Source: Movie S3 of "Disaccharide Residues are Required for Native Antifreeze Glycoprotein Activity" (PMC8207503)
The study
The authors purify AFGPs from the Antarctic toothfish Dissostichus mawsoni, chemically modify hydroxyl groups on their disaccharides, and compare the structure and antifreeze activity of the variants with those of the native protein. One activity measured is thermal hysteresis, the difference between the melting point and the freezing point.

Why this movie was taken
It is the thermal hysteresis test of one variant, AFGP-car, in which the galactose C-6 hydroxyl has been oxidised first to an aldehyde and then to a carboxylic acid. The label reads "AFGP-car at 10 mg/mL"; the protein is in water. A single seed ice crystal, about 10 µm and disc-shaped at the start in these tests, is watched through a microscope in a nanoliter cryoscope (osmometer) while the temperature is lowered; the stated cooling rate is 0.074 °C/min. There are no cells, no fluorescent markers and only one panel. No clock, temperature readout or scale bar is visible in the frames supplied.

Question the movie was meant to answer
Does the ice crystal change in shape or size during cooling with this variant, and if so, how and in which directions?

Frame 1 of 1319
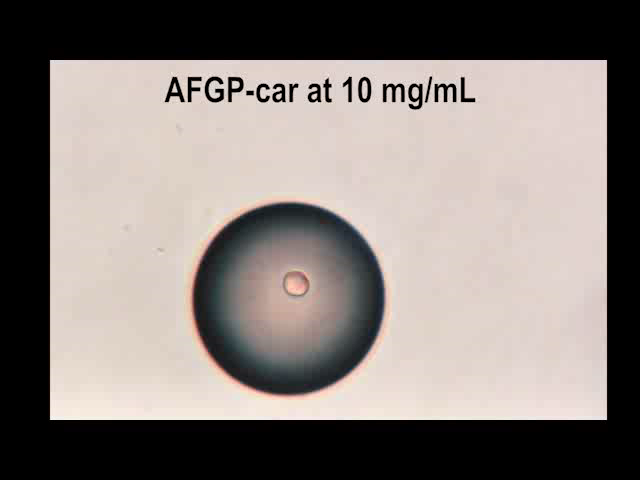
The system is one ice crystal sharing a nanolitre droplet with a modified fish antifreeze. The Antarctic toothfish lives in seawater colder than the freezing point its blood salts alone would give, and AFGPs close that gap by stopping ice that enters the body from growing. Native AFGPs are repeats of Ala-Ala-Thr, with a galactose–N-acetylgalactosamine disaccharide on each threonine. In the usual model they adsorb to ice, mainly on prism faces, so that ice can advance only by bulging between bound molecules. Those curved fronts are costly to extend, which lowers the freezing point but hardly changes the melting point.

AFGP-car carries a carboxyl group, probably mostly charged in water, in place of galactose's C-6 hydroxyl. Cooling will test whether it still holds the ice: a stable crystal would mean strong pinning, whereas growth along certain axes would show which faces are left unprotected.

For now the seed is small, isolated and surrounded by liquid. Its rounded, slightly flattened outline has no sharp corners, as expected of a crystal partly melted back and held near its melting point. The outline alone does not say whether we face the disc along its c-axis or see it tilted or from the side; in other work flat crystals tend to lie with c vertical and longer ones with c horizontal (PMC3481565). One frame cannot show whether AFGP-car has bound.

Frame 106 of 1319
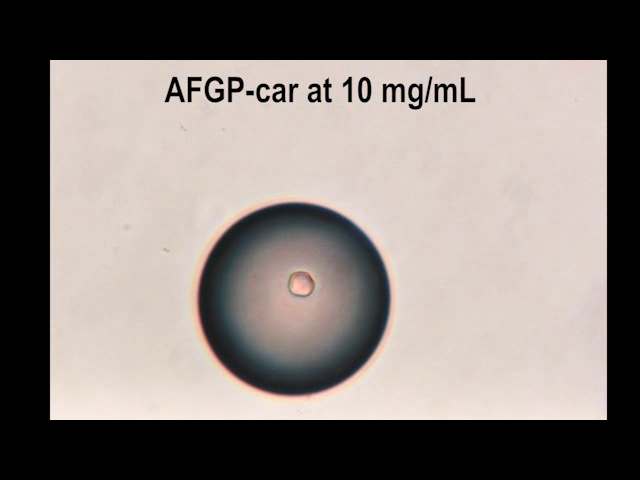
The ice crystal is holding its size while its rim becomes faceted, an early sign that AFGP-car still acts on the ice surface. Its projected area and width have barely changed, but the rounded outline has gradually become a blunt, many-sided figure with straighter sides and clearer corners, most clearly on one side. The poor compression of the first frame exaggerates this slightly, but the frames in between show the same trend.

In pure water, a disc cooled this gently usually stays round as it spreads, because its rim takes up water almost equally in all directions. Here, bound AFGP-car is probably slowing some faces, so tiny additions of ice fill out the corners and then stall. In other moderate antifreezes, crystals just below the melting point likewise develop facets and edges before any clear lengthening (PMC3481565). The carboxyl group therefore seems not to have abolished binding.

The outline does not fix the axes. A hexagon could be the prism rim seen down c, but a short, truncated crystal seen from the side or at a tilt would also show corners. How strong the pinning is remains open, since without a temperature readout the supercooling may still be very small.

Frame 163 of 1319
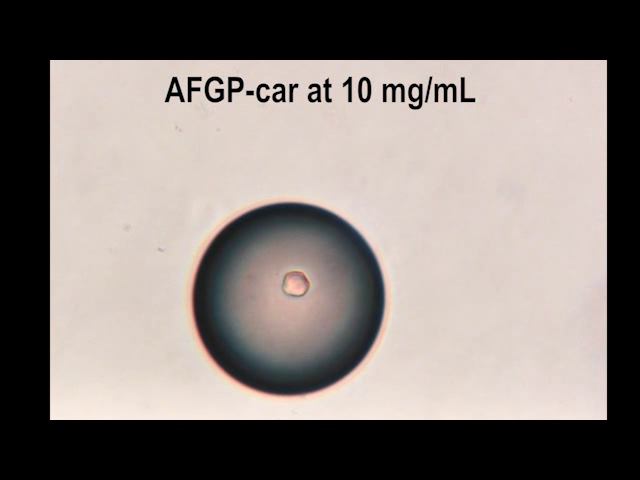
The ice crystal is still nearly arrested, and its facets are becoming a little clearer. Its corners, especially on one side, look crisper and the sides between them straighter, while any gain in size is only slight, close to what can be measured here. That fits AFGP-car continuing to slow the faces it binds: ice probably fills in at the corners until flat, protein-covered faces meet, and then advance almost stops. No spikes or lobes have broken out from the corners, so nothing suggests that the pinning has failed.

A darker line now runs just inside part of the rim. It could mark a sloping face, which would mean the crystal is already turning from a disc into a truncated, faceted body, but it could equally be refraction at a sharper edge. This view cannot yet separate a fully held crystal from one that is slowly growing toward or away from the viewer.

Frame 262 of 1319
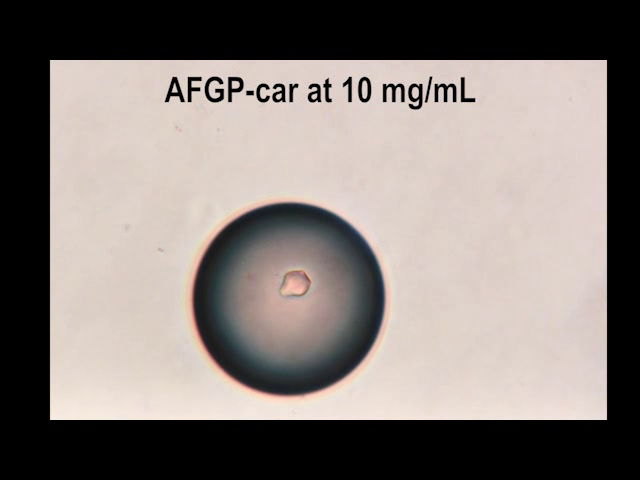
The ice crystal has broken through its antifreeze cover at one place: a single corner has pushed out a blunt lobe, while the rest of the outline has advanced little. The lobe appeared within a few frames, around frame 210, then stayed almost the same length, and its flanks are slightly hollowed where it joins the body. Late in the interval the corner opposite the lobe has become a little sharper. So AFGP-car has let some ice escape locally, and the earlier picture of an unbroken hold no longer applies to this corner.

Two readings fit. If we look down c, ice bulged through thin coverage on the rim along an a-axis. If the crystal lies on its side, the lobe is new ice on a poorly covered basal end, which is where other moderate antifreezes let crystals grow just below the melting point (PMC3481565). The narrowness of the lobe and the sharpening of the opposite corner lean toward the second, but do not settle it.

Either way, protein probably adsorbed to the fresh faces and stalled them. A crystal fully overcome would keep growing under continued cooling, so the escape is local and partial. A brief temperature dip could also have triggered it.

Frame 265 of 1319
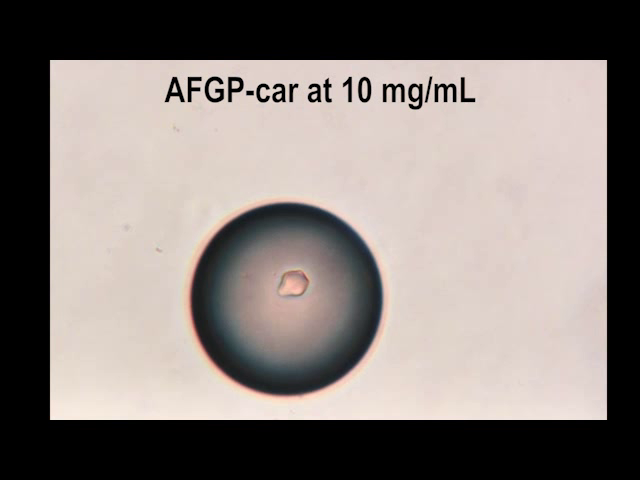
The ice crystal has not measurably grown over these three frames: the blunt lobe has the same length and the opposite corner stays where it was. The lobe's flanks look marginally less hollow, but the whole field, droplet and crystal together, jumped slightly in the same step, so this is not clear evidence of new ice, nor is the displacement growth toward one side.

The lobe is therefore still stalled, which fits AFGP-car having re-covered the freshly exposed ice, but so short an interval adds little to that case. At the stated cooling rate the supercooling has probably barely increased, so the protein has hardly been tested further. Whether the lobe is firmly pinned or only paused, and which crystal axis it follows, remains open.

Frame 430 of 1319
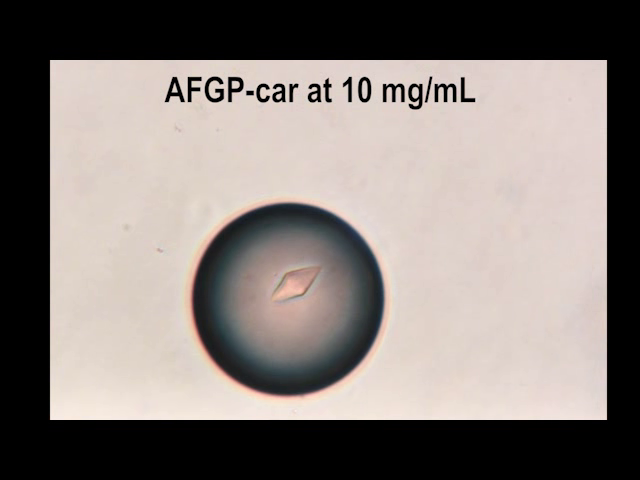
The ice crystal has grown out along one axis at both ends and closed into a pointed, bipyramid-like form, roughly doubling its length while its waist has widened only slightly. The end opposite the old lobe extended first, over about forty frames, and sharpened to a tip; the lobe then tapered too. After a near pause the crystal lengthened again briefly around frame 380, and since then it has hardly changed.

Two opposed tips on one line suggest that this long axis is the c-axis and that the old lobe was the first of its two ends to grow. The new tip rose straight out of the existing corner, and no turning of the crystal was seen.

In other moderate antifreezes, truncated crystals just below the melting point lengthen along c until the basal face has disappeared into tips (PMC3481565). In the usual model, the protein holds prism faces but leaves the basal face poorly covered, so each new basal layer is pinned at its edges and ends smaller than the last. AFGP-car therefore seems to shape ice and restrain a-axis growth, but it did not prevent c-axis growth here. The pauses may mean that tips stall once little basal surface is left. Whether they now hold remains to be tested.

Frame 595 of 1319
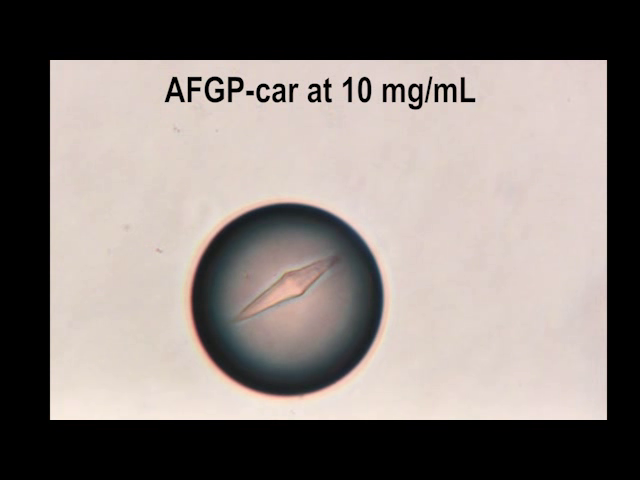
The tips have not held: the ice crystal has roughly doubled its length along the probable c-axis, while its waist has widened by only about a tenth. Lengthening was uneven. Both ends crept out in small steps at first, then surged together around frames 550–570 before advancing more slowly again. AFGP-car is therefore still restraining the waist, presumably by binding prism faces, but it cannot stop ice being added at the tips for long.

The once straight flanks now curve inward, with slender arms tapering from a wider middle. If each new basal layer is pinned at its edge, deeper supercooling probably lets later layers stop closer to the edge below, giving a steeper taper and a needle-like arm. The pauses and surges may be tips that stall and then escape, although uneven cooling could do the same.

In other moderate antifreezes, finished tips mostly stay intact until the freezing point, when needle-like ice shoots out along c (PMC3481565). Here the whole arms lengthen in spurts without such a spicule, suggesting strong ice shaping but a weak hold on the tips. The tips are entering the dark droplet margin, so their latest rate is uncertain.

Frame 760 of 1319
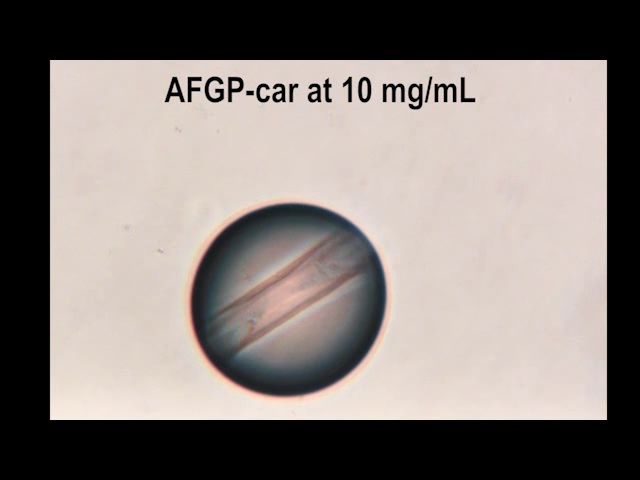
The ice crystal is now widening as well as lengthening, so AFGP-car is no longer holding its sides still. The tips first ran into the dark droplet margin; then the slender arms thickened to the width of the old waist, erasing the inward-curving flanks and making an almost parallel-sided column. The waist itself began to widen rather suddenly, near frame 655, and the middle is now about one and a half times its former width.

The timing suggests two causes, not exclusive. Further cooling may let ice bulge between bound molecules on the prism faces. The ends have also met the droplet boundary, which may resist c-axis growth and leave more supercooled water for the sides. That boundary is not a full stop, because from about frame 700 the droplet begins to stretch slightly along the crystal's long axis.

The sides remain straight and advance without a burst, so bound AFGP-car may still be slowing and shaping them; the earlier hold on the waist was real but not lasting.

Irregular texture near both ends may mark pits or trapped protein-rich liquid, or just overlapping surfaces.

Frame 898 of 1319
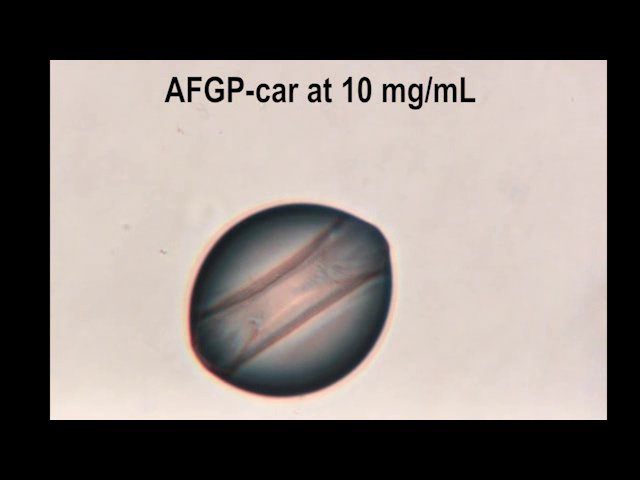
The ice crystal is growing in both directions: it lengthens along the probable c-axis, enough to deform its own droplet, and its middle widens by a further third or so. One end pushed the boundary out first, most clearly from about frame 820, and now forms a blunt, cornered cap; the opposite end followed with a smaller bulge. Ice presses the liquid surface outward against its surface tension, probably fed by a thin film of liquid around the ends.

The column has broadened more near its ends than at its middle, so one flank now bows inward. The older waist may carry more adsorbed AFGP-car, while the newer end regions have had less time to collect it; lensing at the curved droplet margin may exaggerate the flare.

Liquid still lies on both sides, and growth stays gradual. That fits AFGP-car slowing and shaping prism faces, but it has not arrested growth in any direction.

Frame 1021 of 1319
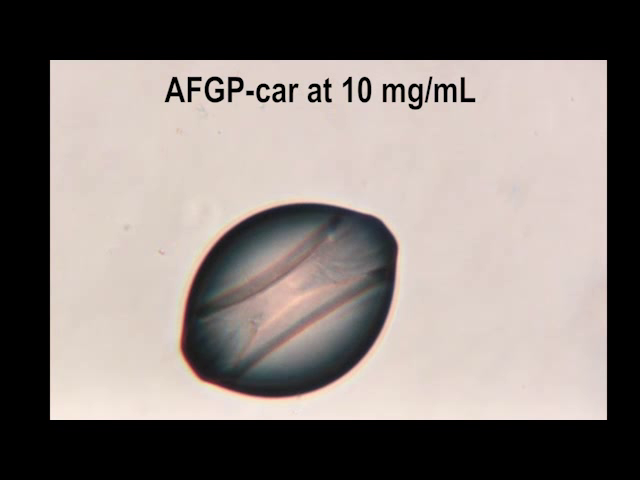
The ice crystal keeps growing along its probable c-axis, and its sides are still advancing, more slowly than the ends. Both ends push steadily outward at about the same pace as before, stretching the droplet into a lemon shape with blunt, angular caps, and the end that lagged before is catching up. The waist has widened by a further tenth or more, so side growth has probably slowed but not stopped.

This unequal growth fits AFGP-car still slowing the prism faces while failing to block addition at the ends, which is probably fed by liquid drawn along the surface. As ice excludes protein and other solutes, the remaining liquid should become more concentrated. That could strengthen coverage of the sides; it could also lower the supercooling, though 10 mg/mL of a large protein depresses the melting point little unless its counterions or residual salts add to it.

The second flank now bows slightly inward too, and the dark bands along both flanks are broader, with their outer edges moving out while the inner edges stay nearly put. They may be sloping or curved side faces as the crystal thickens in depth, though refraction could contribute. No sudden burst occurs, and liquid remains on both sides.

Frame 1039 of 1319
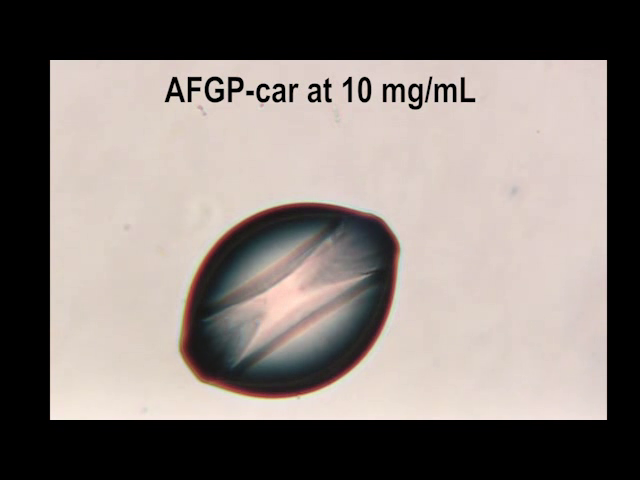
The ice crystal has barely changed over this short interval: its waist and flanks stay in place, the ends have advanced at most marginally, and liquid remains on both sides. AFGP-car is therefore still keeping side growth slow, but this adds little new evidence of its strength.

A refocus, which also sharpens background specks and alters the droplet's fringe, accounts for most of the apparent change. It shows the crystal's interior better: a clear waist meets a grey, textured wedge at each end, narrowing toward the middle. These wedges may be hollows or trapped protein-rich liquid, left where ice grew faster around the edges of each end than at its centre. Sloping faces at different depths, seen through the curved droplet, could look similar.

The flank bands now look narrower in places, so their breadth depends partly on focus and my last note's suggestion of thickening in depth is weakened.

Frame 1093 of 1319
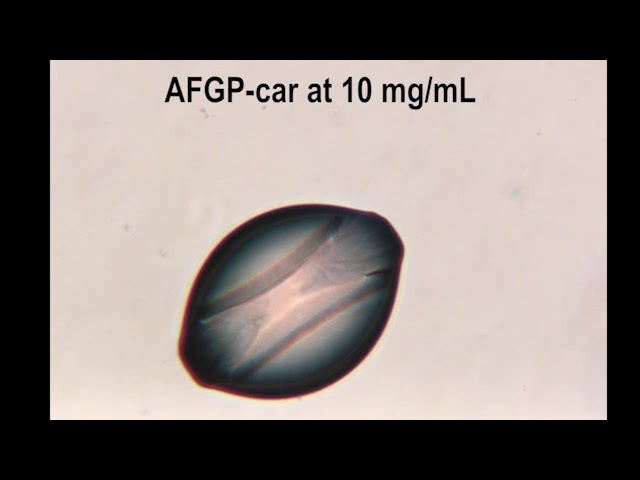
The ice crystal is still creeping outward. Both ends have pushed the droplet edge out by similar small amounts along the probable c-axis, together lengthening it by about three percent, and the flanks have moved out slightly as well. In distance, AFGP-car is still slowing the sides more than the ends, but it holds neither. End growth is somewhat slower than before, possibly because the remaining liquid is more concentrated or is reached only through a thin film.

A small dark cleft has become gradually more distinct beside one corner of the larger cap. It may be a groove or a pocket of liquid closing between ice fronts that meet unevenly, although a crack or a sharp internal edge is also possible.

The fading of the wedges and the broader flank band appear late and together with a change in the droplet's fringe, so they mostly reflect another refocus. They do not show that the possible hollows have filled with ice. Liquid remains on both sides, with no sudden burst.

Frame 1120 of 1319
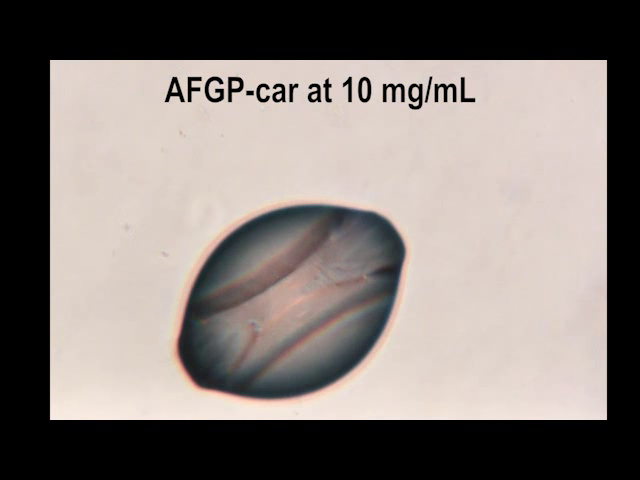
The ice crystal itself has changed little over this interval: both tips creep outward only marginally, and no real shift of the flanks can be separated from a change of focus. Liquid remains on both sides, so AFGP-car, perhaps helped by solutes concentrating in the remaining liquid, is still keeping side growth slow.

Most of what appears to change inside the two ends is refocus, which runs through the whole interval and is strongest at its close. The line running from a small pit toward the flank in one end becomes distinct again, but the same line was visible before the wedges came into focus, so it is an older structure seen at another depth rather than a new one. The darkening and apparent widening of the cleft beside one corner cannot be separated from the same defocus.

The cleft and the pitted line may still be real grooves where ice fronts advanced unevenly and left protein-rich liquid between them, since liquid with more solute freezes later. A crack, or an edge at another depth, remains possible. The broader flank band and softened wedges are also mostly refocus.

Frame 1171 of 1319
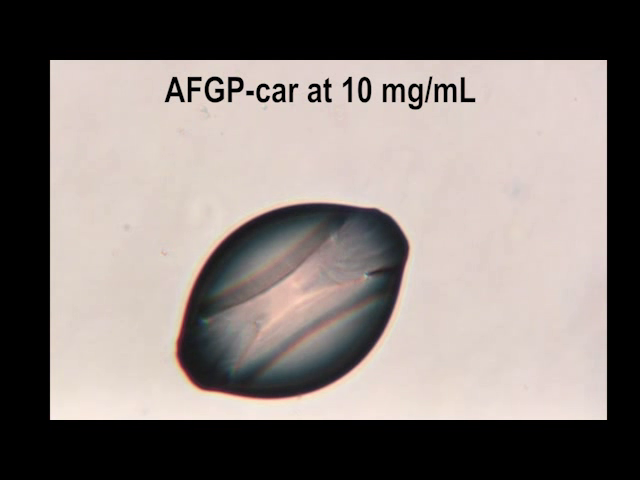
The ice crystal adds a sliver of ice at its larger end while the opposite end moves less, and its flanks creep outward by a small amount, so AFGP-car, perhaps with help from concentrating solutes, slows growth everywhere but stops it nowhere. Lengthening along the probable c-axis remains the faster route in distance. Liquid remains on both sides without a burst.

Most of the internal change comes from focus, which softens and then sharpens late in the interval. The line in the end away from the larger cap fades, and the cleft becomes a narrow spike ending at a point. The cleft itself persists across focal settings, favouring a real groove or crack over a passing optical edge.

The wedges reappear, so they had not filled in. Fine streaks fan through the larger end, possibly grooves or steps left by ice advancing unevenly between protein-covered patches, with liquid perhaps trapped between them.

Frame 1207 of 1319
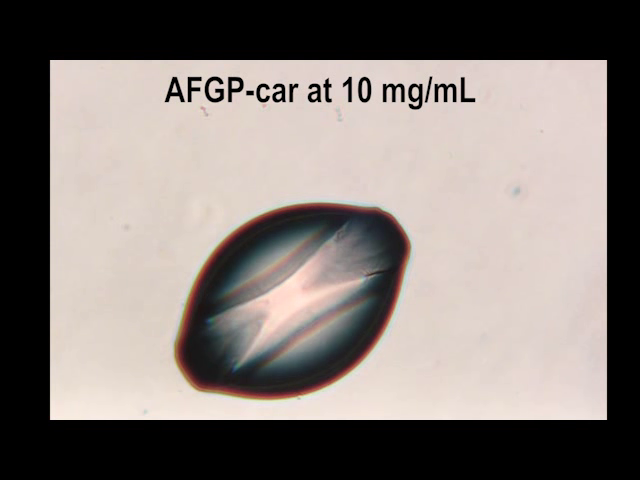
The ice crystal has hardly grown over this short interval: any advance of its ends or flanks is no larger than the change in the droplet's fringe. Liquid remains on both sides, so AFGP-car, possibly helped by concentrated solutes, still keeps side growth slow.

A gradual refocus, which also sharpens background specks, reveals the interior rather than changing it. Each end now shows a clearly bounded wedge pointing toward the waist, giving an hourglass pattern. Such similar wedges, recurring at several focal settings, are probably real structures. In other work, larger AFGPs that did not stop growth along c left hexagonal pits in the basal face (PMC5274654). These wedges could be large hollows of that kind, though sloping outer faces flaring toward the ends would look similar.

With the wedges again in focus, as they were some 150 frames ago, the outer edge of one flank lies clearly farther out than it did then. The inner edge of the hourglass has barely moved, so the waist has been widening slowly behind the focal changes.

The cleft persists and now looks slightly forked, favouring a groove or crack. The streaks fade as the wedge edges sharpen, so they probably lie at another depth.

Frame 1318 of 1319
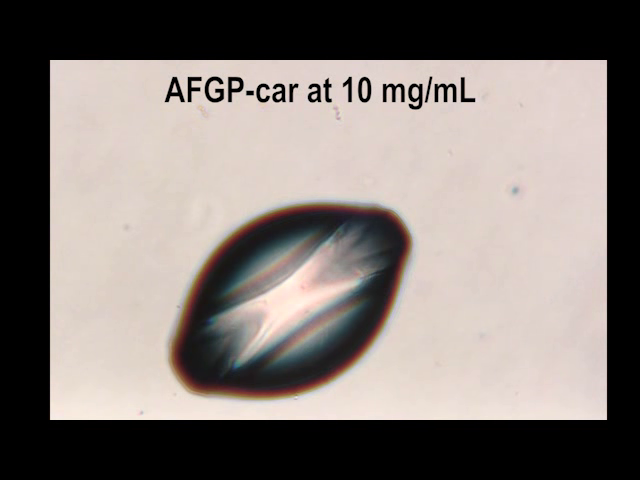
The ice crystal ends the movie still creeping along its probable c-axis at both ends, with its waist and both flanks almost held in place. The end that had hardly moved now advances slightly more than the larger cap, and the movement is spread through the interval rather than ending early. Blurring of the droplet edge affects the first part, but the lengthening continues after the focus has settled.

An early refocus brings back the fanning streaks, softens the wedges and makes the cleft less forked. The fork is therefore weak evidence for a groove or crack, although the wedges and cleft themselves persist.

Overall, the crystal grew in both directions, but mainly lengthwise, with pauses but without a lasting arrest. AFGP-car probably still binds prism faces and shapes ice, but gives little thermal hysteresis here, so oxidising galactose C-6 may weaken pinning more than binding. Concentrating solutes could add to the late slowing. Measuring any loss needs temperature readings and native AFGP tested alongside.

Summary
In the usual model, AFGPs adsorb mainly to ice prism faces, so ice must bulge between bound molecules, which lowers the freezing point. AFGP-car was tested on one seed crystal during cooling; without a clock or temperature readout, times are frame numbers.

The crystal kept its size while its round outline became faceted (1–163), then pushed out one blunt lobe near 210 that stalled (to 265). By 430 both ends were pointed along one axis, probably c. Length doubled again by 595, in small steps and a surge near 550–570, while the waist widened only about a tenth. From about 655 the sides advanced too, making the middle about one and a half times as wide by 760 and roughly twice by 898. The ends stretched the droplet from about 700 and drew it into a lemon shape. Both ends kept growing to 1318. The sides slowed but went on widening until about 1207, and were nearly still only at the end, with liquid left on both sides.

AFGP-car probably still binds and shapes ice, but did not lastingly stop it. Solutes concentrating in the remaining liquid may add to the late slowing.

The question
Yes: the crystal changed in both shape and size. It first became faceted with little growth (1–163), then extended one lobe (by 262) and lengthened at both ends, probably along c (265–595). From about 655 it grew sideways as well as lengthwise, with the ends always covering more distance than the sides from 760 on.

The movie answers clearly that ice grows with this variant, and in two directions. The opposed tips make the long axis very probably c, with the lobe as the first end to grow; no turning of the crystal was seen, but the axes were not measured. It cannot give a thermal hysteresis value. In the paper's companion movies, the native protein and the aldehyde variant release thin needles that shoot across the droplet. AFGP-ipp and the small AFGP-8 isoform thicken slowly into a lens, as here, which fits a weaker hold but does not measure it.

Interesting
1. The sides held until about 655, when the tips had reached the droplet margin, and then widened rather suddenly. Deeper supercooling may have overcome the pinning, or the obstructed ends may have left more supercooled water for the sides. The timing is clear; the cause is uncertain. Repeating with larger droplets and logged temperature would separate these, and labelled AFGP-car would show whether coverage changes.

2. Wedges narrowing toward the waist recur at several focal settings, and similar wedges form at the crystal ends with AFGP-ipp and AFGP-8, so they are not peculiar to the carboxyl group. They may be hollows in the basal ends holding protein-rich liquid, or sloping outer faces. I am fairly sure they are real structures, but unsure which. Confocal imaging with a dye that ice excludes, plus polarised light to find the c-axis, could tell.

3. Early lengthwise growth came in spurts and pauses: the lobe near 210, both tips over 265–310, a step near 380, and a surge near 550–570. Tips may stall as protein covers them and then escape, or the cooling may have been uneven. Confidence is low from one crystal. Repeats with logged temperature and different holding times would test whether longer adsorption lengthens the pauses.

